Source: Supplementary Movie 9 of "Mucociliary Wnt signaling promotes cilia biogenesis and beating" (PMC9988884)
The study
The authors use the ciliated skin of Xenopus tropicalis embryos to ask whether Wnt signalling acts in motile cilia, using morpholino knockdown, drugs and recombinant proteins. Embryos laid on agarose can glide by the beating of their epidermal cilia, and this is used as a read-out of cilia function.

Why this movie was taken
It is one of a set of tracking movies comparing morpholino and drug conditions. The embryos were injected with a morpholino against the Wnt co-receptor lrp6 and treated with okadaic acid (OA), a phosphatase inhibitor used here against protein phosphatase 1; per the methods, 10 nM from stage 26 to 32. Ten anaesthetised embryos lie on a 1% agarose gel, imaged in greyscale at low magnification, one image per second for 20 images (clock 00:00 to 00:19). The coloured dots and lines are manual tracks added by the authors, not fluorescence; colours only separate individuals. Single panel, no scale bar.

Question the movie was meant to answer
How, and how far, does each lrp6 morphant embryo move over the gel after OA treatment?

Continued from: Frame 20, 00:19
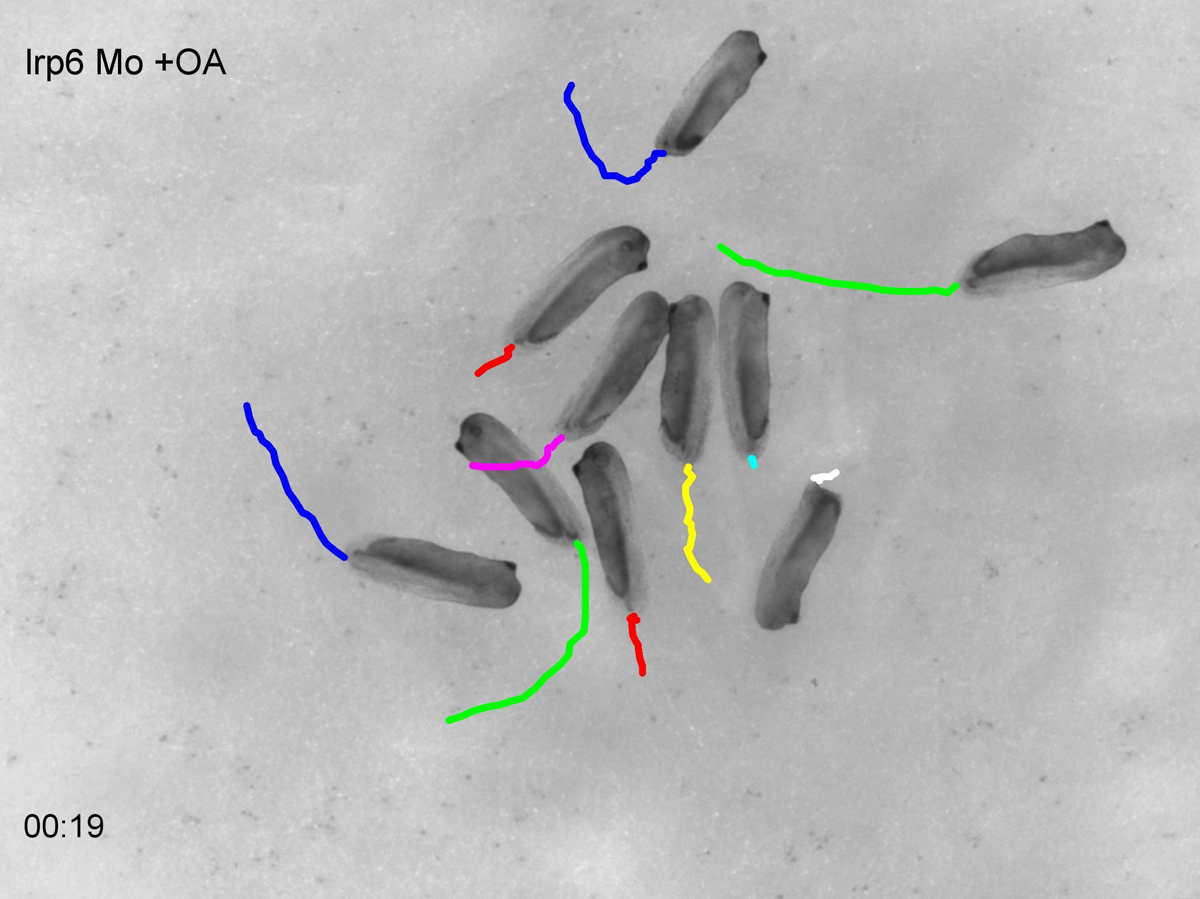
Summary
Multiciliated cells in Xenopus skin normally beat toward the tail, driving fluid and mucus backward and the embryo head-first. Eight of ten okadaic-acid-treated lrp6 morphants advanced by 00:03. Their straight trunks and differing headings point to ciliary thrust rather than swimming or a shared drift, although no cilium is visible. One then stopped by about 00:04, and a second slowed to a near stop between 00:06 and 00:12, leaving six moving at 00:19.

The fastest glider kept an even pace of about 0.075 body lengths per second while curving ventrally by nearly 30 degrees. The uppermost embryo swung about 100 degrees dorsally, mostly by 00:12, then slowed to a creep. The embryo that met a neighbour's flank shoved it aside and turned about 90 degrees ventrally, a turn that began before contact, while largely keeping its pace. Two embryos in head-to-head contact travelled together throughout, folding from about 95 to 35 degrees apart. Thrust thus persisted, but its net effect varied with probable differences in beat, drag, adhesion and contact.

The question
Movement ranged from almost none to sustained gliding. By 00:19, tail tips ended about 1.4, 1.3 and 1.0 body lengths from their starts in the three best gliders, 0.7 in the uppermost embryo and 0.5–0.7 in the joined pair. The two that stopped ended about 0.25 and 0.35 away, and the two near-static ones 0.15 or less. Turning makes tail-tip tracks imperfect measures of forward travel.

The movie answers clearly how far each embryo moved, in relative units, with 00:00, 00:06, 00:12 and 00:19 showing it best. The median tail shift here, about 0.6 lengths, lies between those in the companion movies of DMSO-treated lrp6 morphants (about 0.1, best about 0.4) and control-morpholino embryos (about 1.0, range 0.5–2.2). This supports a substantial, perhaps partial, rescue, from ten animals per condition. How they move is answered only partly: gliding supports ciliary propulsion, but the movie cannot say whether PP1 mediates the drug's effect.

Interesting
First, the joined embryos touch at or near their cement glands and pivot about that contact. Sticky gland mucus may form a hinge that transmits ciliary force. Contact is clear; adhesion is moderately likely. Removing the glands or pulling pairs apart gently would test it.

Second, of the four embryos outside the pair that keep moving, three turn toward their ventral side and only the uppermost turns dorsally. All four turns are counterclockwise as viewed, so this movie alone would also fit a weak swirl. In the control-morpholino movie, however, nine of ten embryos turn ventrally, six of the ten clockwise and four counterclockwise, which favours a body-based bias. Probable causes are drag from the ventral cement gland, body curvature or uneven ciliary force. Confidence is moderate. Removing the glands, flipping embryos and mapping flow on both flanks would separate these.

Third, two embryos glide, then stop without restarting. Adhesion seems likelier than absent cilia, especially as some control embryos also pivot about nearly stationary heads, but fading beat is possible. High-speed imaging of stopped embryos, then lifting them free to see whether gliding resumes, would distinguish these.

